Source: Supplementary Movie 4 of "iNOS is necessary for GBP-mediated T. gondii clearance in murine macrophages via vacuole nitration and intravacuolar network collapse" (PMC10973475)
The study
The authors infect mouse macrophages with the parasite Toxoplasma gondii, which lives inside a membrane-bound vacuole in the host cell. They test how inducible nitric oxide synthase (iNOS) and interferon-inducible guanylate binding proteins (GBPs) affect the parasite.

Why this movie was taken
It follows individual parasites and GBP2 in living cells. The hosts are RAW 264.7 macrophages (RAW-Cas9 line) with inducible GBP2 fused to the blue fluorescent protein mTagBFP2 (apparently shown in magenta), primed with IFNγ and the TLR2 ligand Pam3CSK4. The iNOS inhibitor 1400W was probably also present, but the legend does not say so for this movie. The parasites are type II Me49 expressing GFP (green) and luciferase. Host cell outlines are not labelled. Single panel; confocal, 20x objective, three z-planes over 8 µm; stated interval 20 min. The printed clock (apparently h:min:s) runs from 00:30:00 to 19:30:00; whether its zero is the moment of infection is not stated. Scale bar 5 µm.

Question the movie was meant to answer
How do the parasites and the GBP2 signal at them behave over the course of infection?

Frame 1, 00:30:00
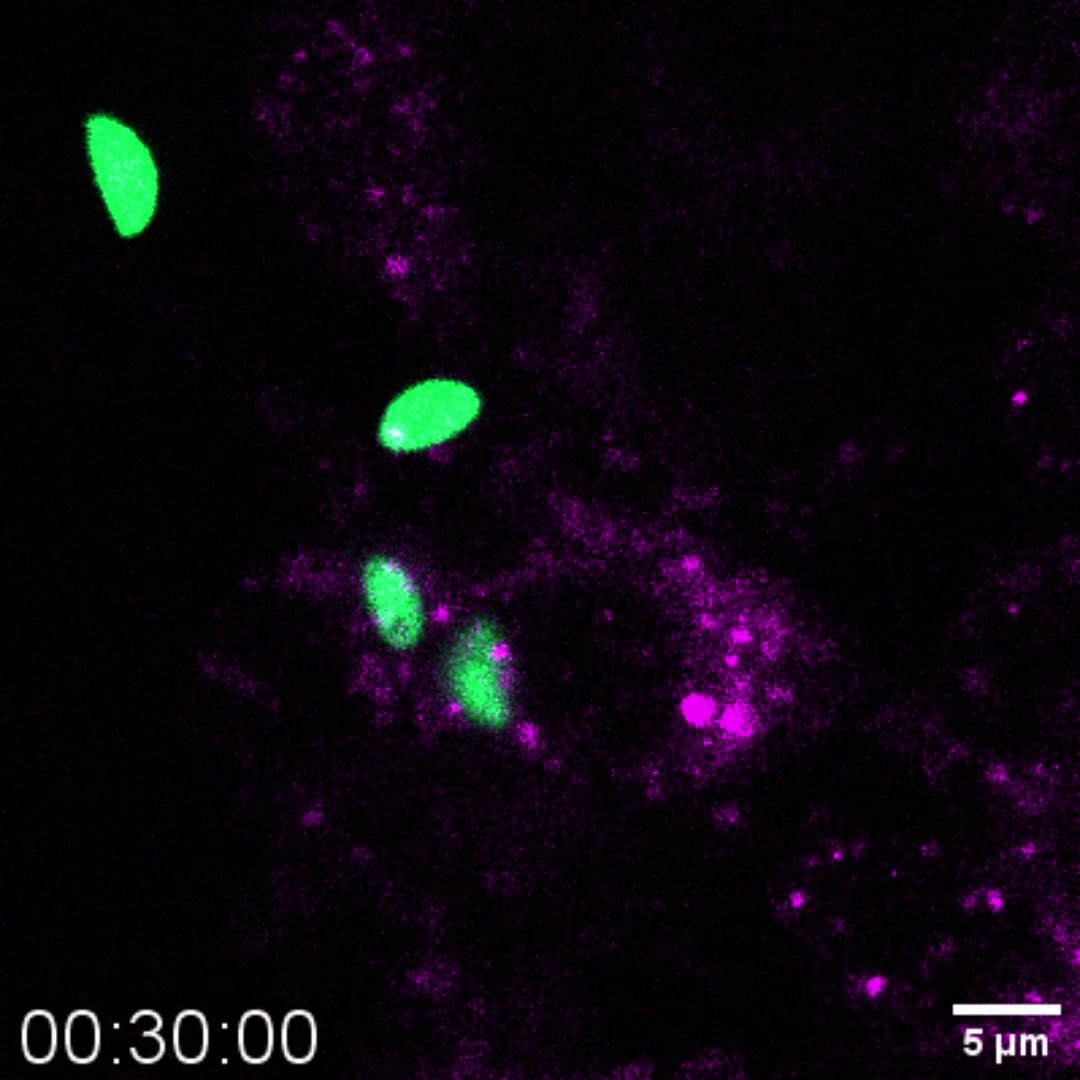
The system is a contest over a membrane. Toxoplasma tachyzoites enter a macrophage and seal themselves in a parasitophorous vacuole, where they normally avoid lysosomes and divide in two by internal budding. IFNγ priming makes the macrophage express immunity-related GTPases and GBPs; in other work, these load onto the vacuole, GBP2 among them, and can rupture it and expose the parasite. IFNγ with TLR2 stimulation also induces iNOS, whose nitric oxide can restrain parasites but may also alter GBP recruitment, hence the probable use of 1400W. The movie asks whether GBP2 reaches each parasite, and what then becomes of that parasite.

At the start, four separate parasites, each about 5 µm long, have the size and shape of single tachyzoites, with no sign of division yet. GFP fills the upper two evenly, suggesting intact cells; the lower two are dimmer and patchier, from damage or simply from lying out of focus. GBP2 is mostly diffuse and punctate in the host cytoplasm, around a dark area that is probably a nucleus. A few GBP2 puncta touch the lower two parasites, and some signal overlaps them, but no continuous coat encloses any parasite. Without host outlines, I cannot confirm that all four are intracellular.

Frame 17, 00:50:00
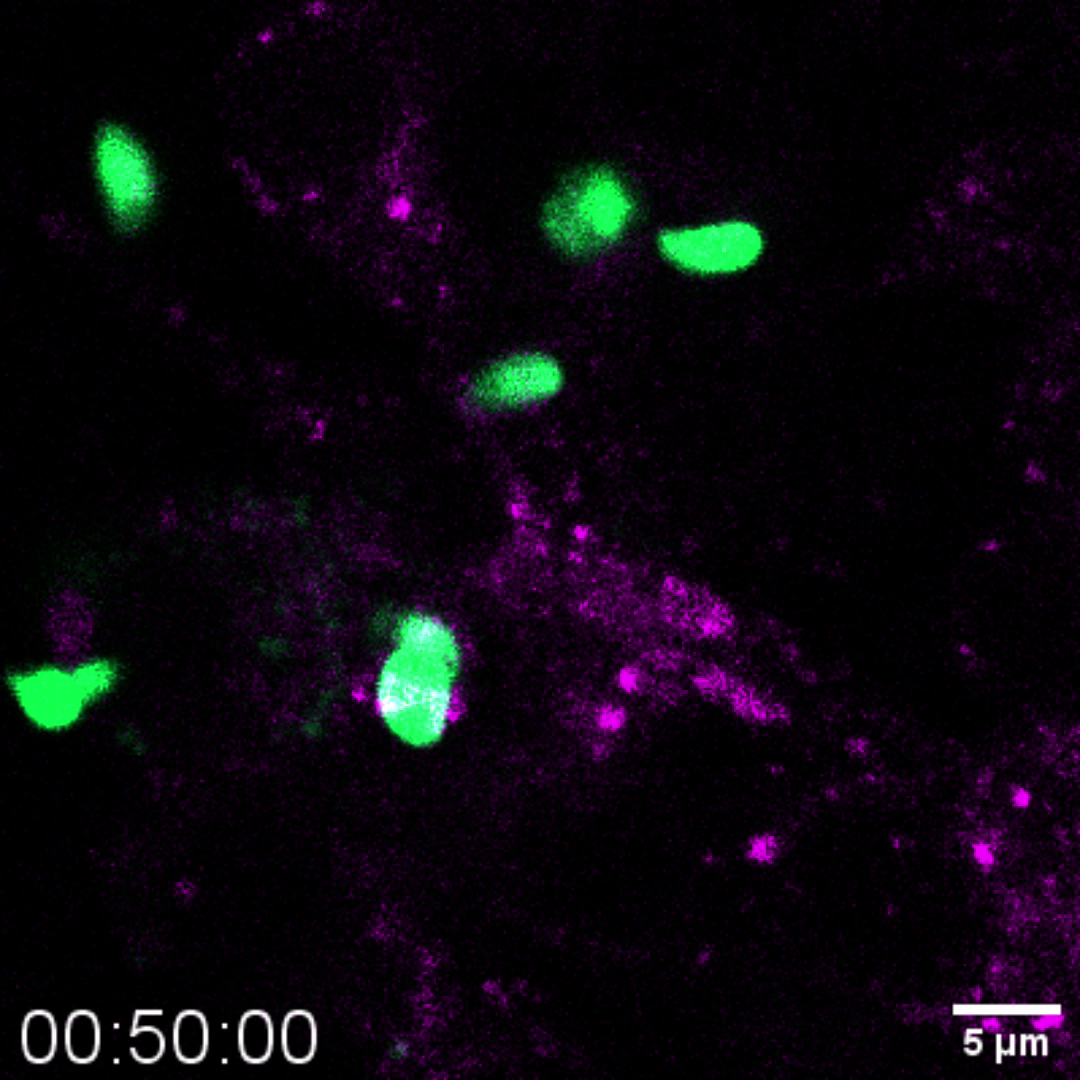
The parasites and their hosts are still rearranging, and GBP2 is now more clearly associated with one parasite group. Six GFP-positive bodies are present instead of four, but 20 minutes is far too short for tachyzoites to divide, as a cycle takes several hours in other work. The newcomers probably glided in, were carried by motile macrophages or entered the imaged depth. Identities across this step are therefore uncertain, except for the parasite at upper left, which has barely moved.

Where the lower two parasites lay, a brighter, constricted body now probably contains both, pressed together or overlapping. If so, their earlier dimness was focus rather than damage. GBP2 overlaps its upper end and a band across its middle, with puncta at its sides. Equally bright neighbours lack this overlap, arguing against simple GFP bleed-through. This could be early, uneven loading onto vacuole membrane, but no closed coat is visible. Faint GFP patches in the cytoplasm nearby could be parasite debris or autofluorescence.

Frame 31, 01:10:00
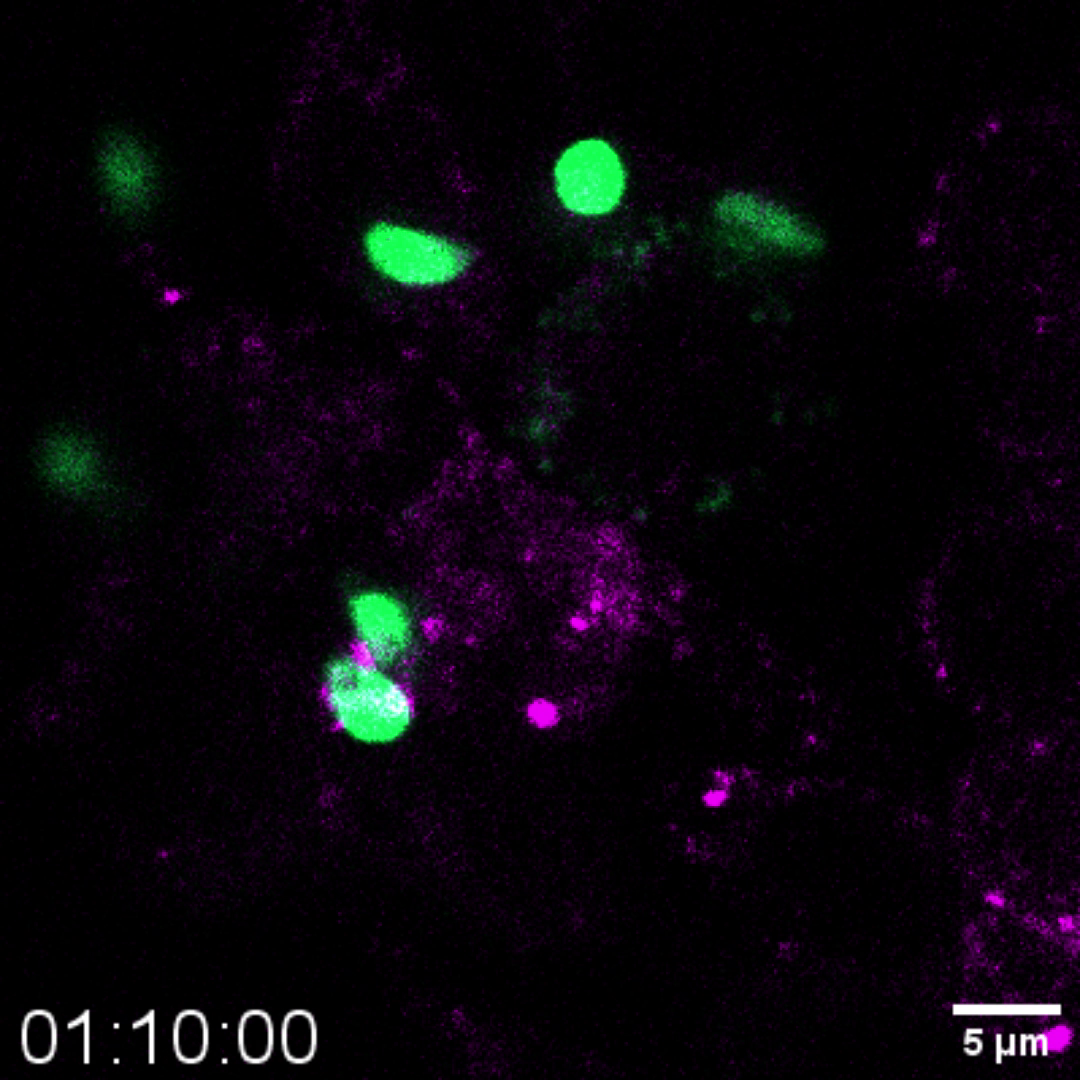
The pair of parasites beside the GBP2-rich cytoplasm has now separated into two bodies, supporting the earlier reading of two overlapping tachyzoites rather than one constricted cell. The host is probably treating them differently. GBP2 is concentrated on the lower parasite, in bright patches along both flanks and overlapping part of its body, while the upper one shows it mainly where the two meet. This association has persisted for 20 minutes despite movement, so chance overlap with passing puncta is less likely and patchy loading onto vacuole membrane more likely. The coat is still incomplete. At its upper end the lower parasite's GFP is dimmer around a small dark spot, perhaps early damage, but tilt or an organelle that excludes GFP could look the same.

The other five parasites show no GBP2 enrichment. Several have shifted or dimmed, most simply by moving or leaving focus; the fading upper-left one has kept its place and shape, so I would not call it dying.

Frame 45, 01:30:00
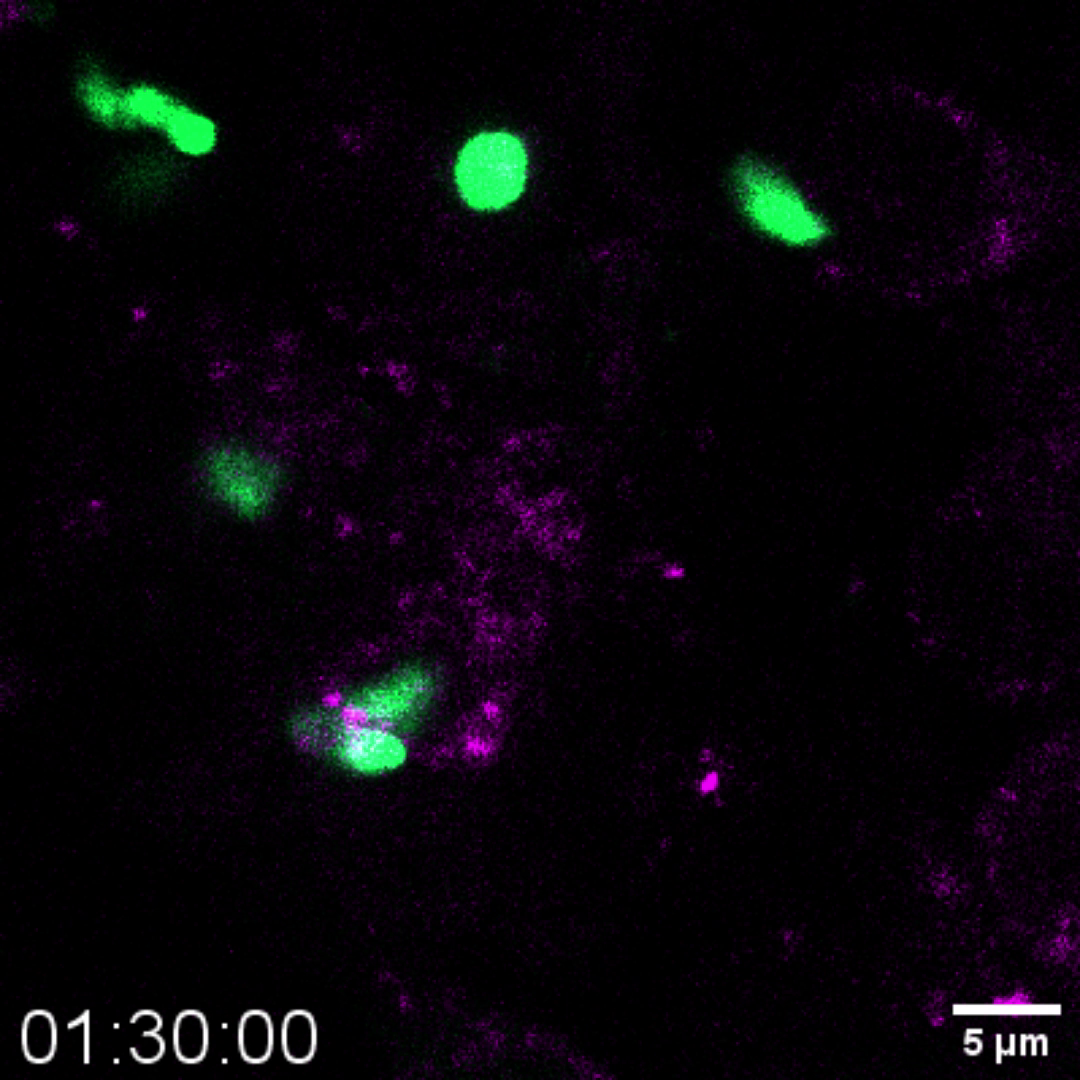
The macrophage keeps GBP2 at the same parasite pair, so the association has now lasted about 40 minutes, still as patches rather than a closed coat. GBP2 puncta sit in the cleft between the two, and GBP2 overlaps the upper left part of the lower parasite. Bright GFP there has shrunk to a compact body, beside a dim zone where weak GFP mixes with GBP2. That zone could be a parasite losing cytosolic GFP after its membranes were breached, but a tilted or out-of-focus parasite would look the same. A GBP2 cluster also lies just to the right, not clearly on either parasite.

The other parasites remain without GBP2 enrichment. The one at upper right has brightened again, so its earlier dimming was focus. A bright, elongated body with constrictions has appeared at upper left, possibly a tachyzoite deforming as it glides or squeezes into a cell, though touching parasites are possible; its source is uncertain. The faint cytoplasmic GFP patches have almost gone, leaving their nature unresolved.

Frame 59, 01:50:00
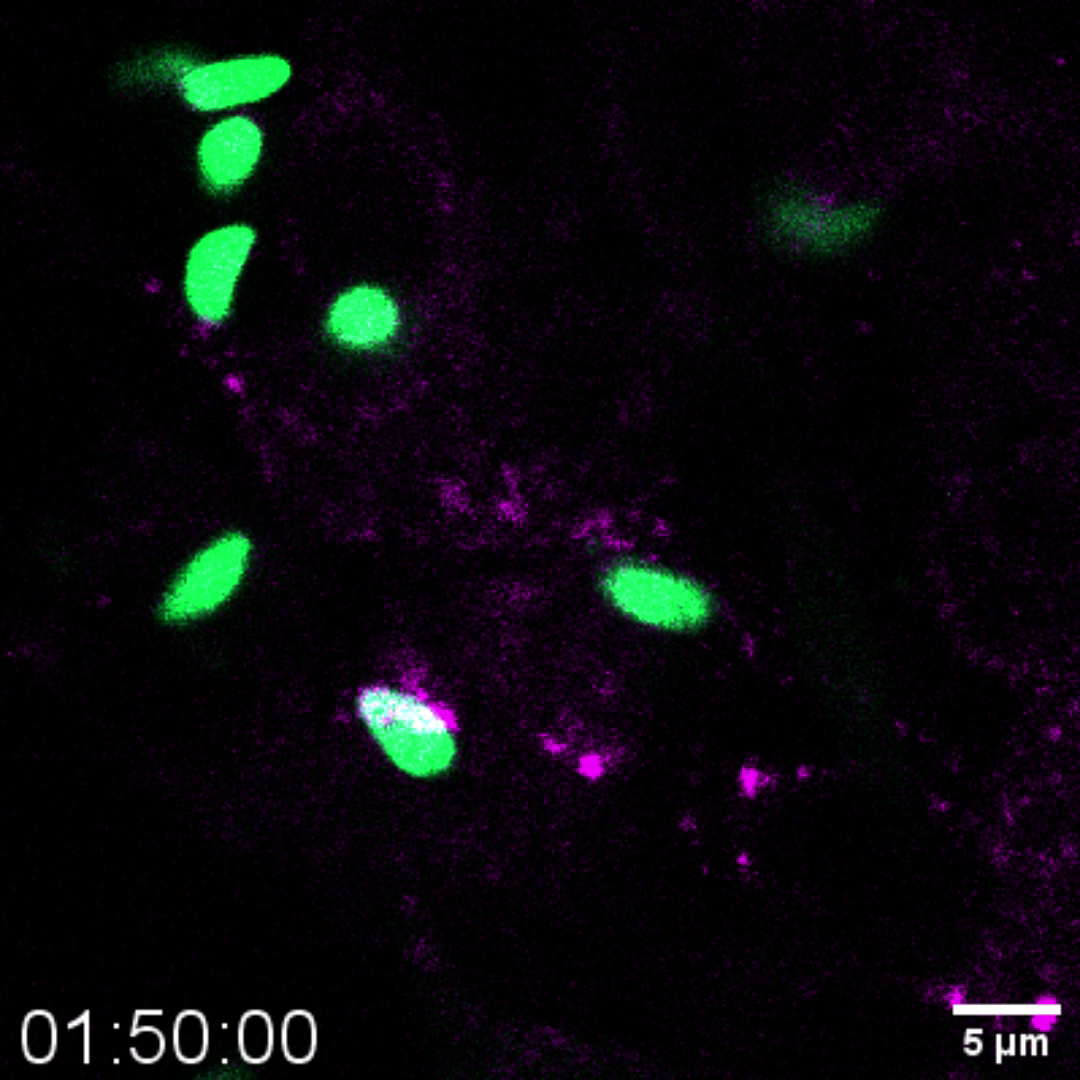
The macrophage has probably strengthened its GBP2 response on one target, while intact-looking neighbours go without. GBP2 now forms a dense cap over the upper side of the lower parasite, with its brightest patch at the right edge, in place of scattered puncta. It still leaves the other side bare, so the likeliest reading is loading onto part of the vacuole membrane. The light microscope cannot show whether that membrane is ruptured or whether GBP2 has reached the parasite itself. This parasite's GFP is bright and sharply bounded, giving no sign of cytosol loss; the earlier dim zone was probably a tilted or out-of-focus parasite. Its partner is no longer distinct, and may be stacked with it, out of focus or moved away.

The constricted body at upper left was more likely touching parasites, since several separate tachyzoites now lie there. Another has appeared to the right of the GBP2-rich cytoplasm. These shifts reflect movement or focus, not division. A bright left-hand parasite lies about 5 µm from where a dim one was at 01:30; if it is the same cell, its dimness was focus rather than death.

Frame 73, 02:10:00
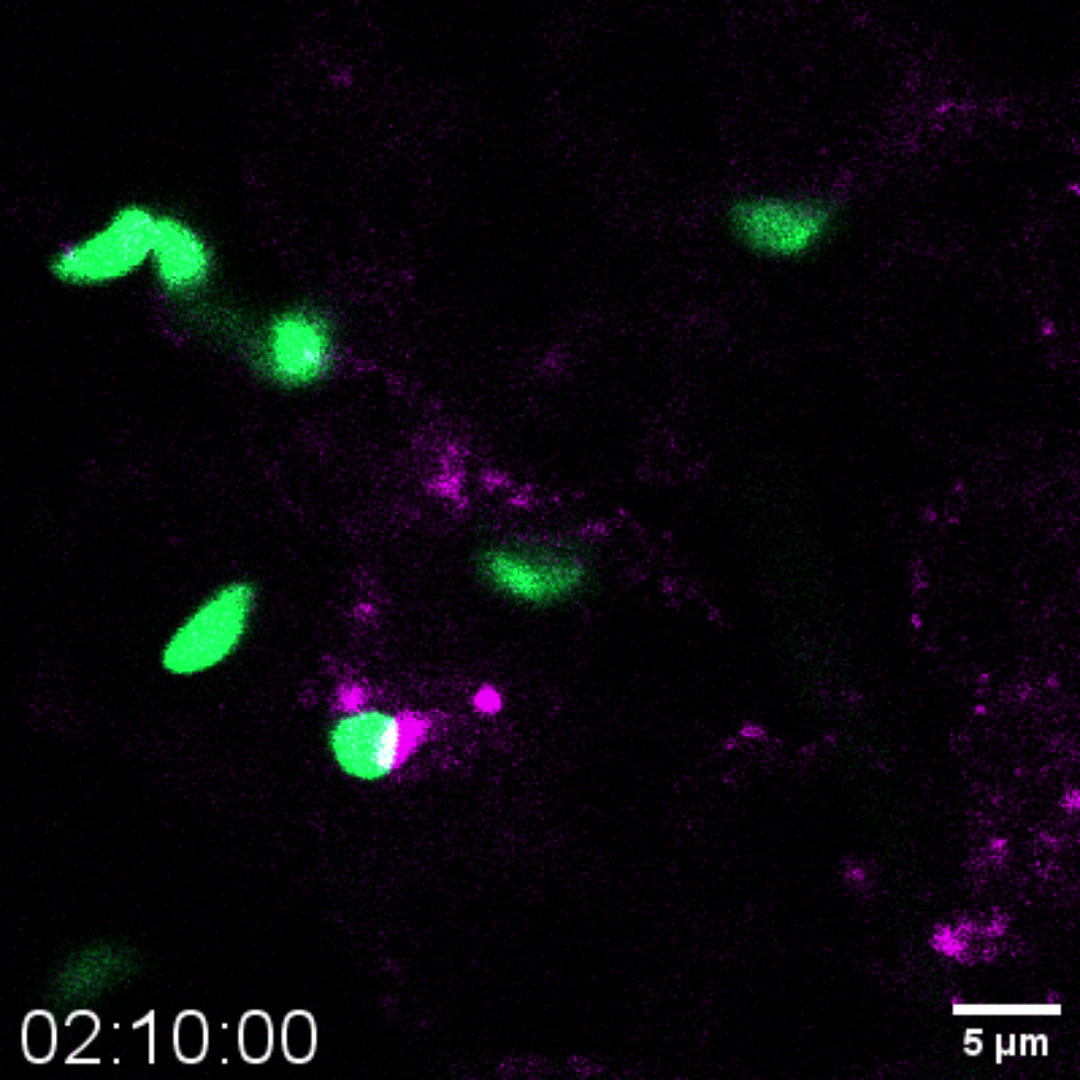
The macrophage keeps GBP2 on the same target, but the protein is now gathered on one side: a dense wedge caps the parasite's right flank, partly overlapping its GFP and partly extending beyond it, with a separate clump at its upper left. The cap lay along the upper side before, so the vacuole has probably turned or GBP2 has redistributed along it. The part beyond the GFP could be GBP2 on vacuole membrane standing clear of the parasite, or on an adjoining GFP-negative structure; the frame cannot decide. The parasite now looks round, about 3 µm across. Rounding through damage is possible, but an end-on view is as likely, since an uncoated neighbour looked round earlier. Its GFP remains bright, so after about 80 minutes of GBP2 contact there is no clear cytosol loss.

The uncoated parasites have moved by several micrometres or changed focus, probably carried by motile hosts. The left-hand one stays sharp and intact without GBP2, so targeting remains selective.

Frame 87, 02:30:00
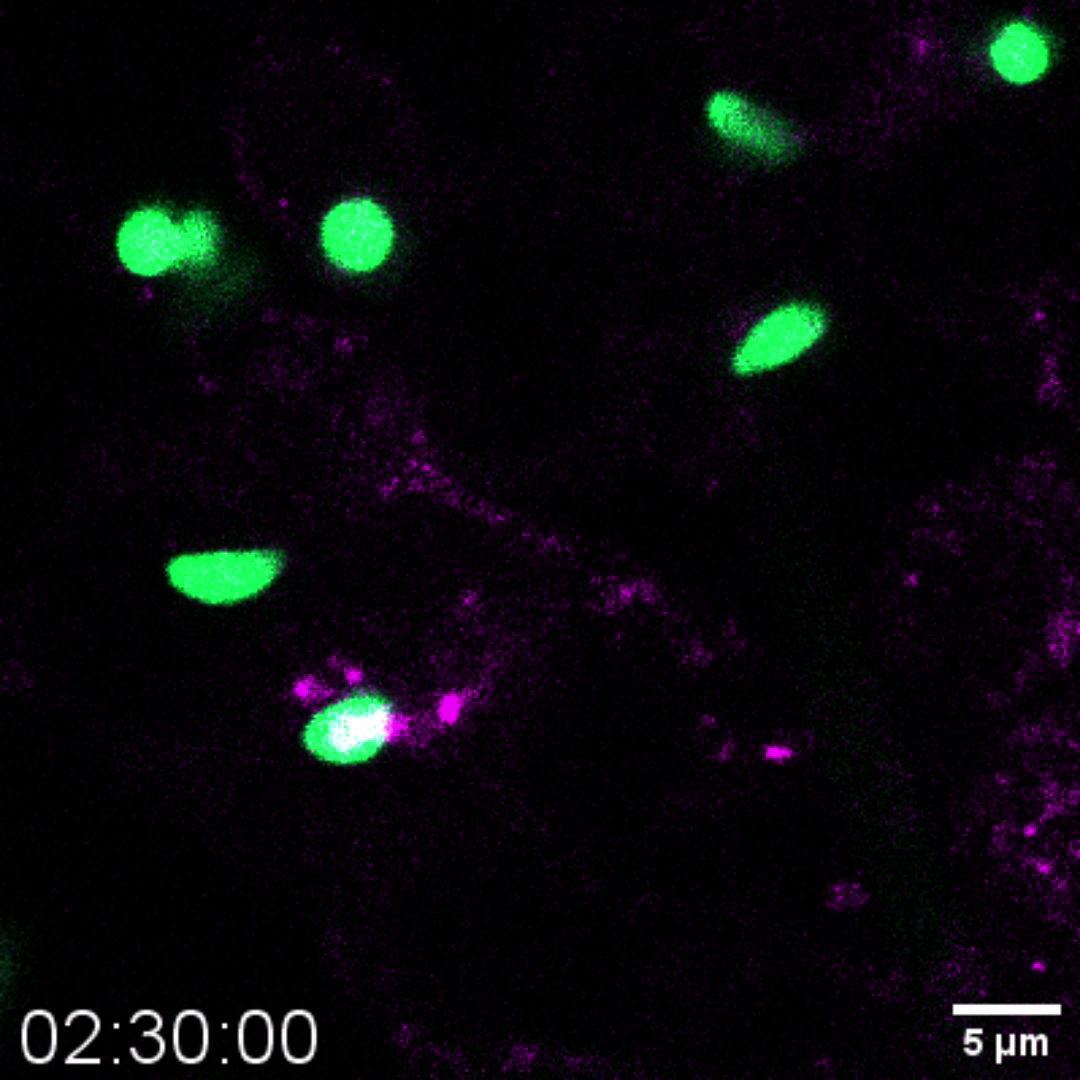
The macrophage's GBP2 now lies across the body of the targeted parasite rather than beside it: dense signal overlaps its centre and upper right, leaving a rim of GFP around the rest, while a small clump remains at the right end and puncta sit at the upper left. In other work, GBP2 can pass through a broken vacuole and reach the parasite's own membrane or interior, so this pattern could mark deeper access. A cap on the vacuole membrane that has turned above or below the parasite would look the same, because axial resolution is coarse here.

The parasite is oval again, about 4 µm long, so its roundness was probably an end-on view, not swelling. Its GFP stays bright, giving no sign that its plasma membrane has leaked.

Uncoated neighbours also appear round, and the left-hand one has turned while keeping its GFP. Several others have moved or changed focus too far to track individually; none shows comparable GBP2 enrichment.

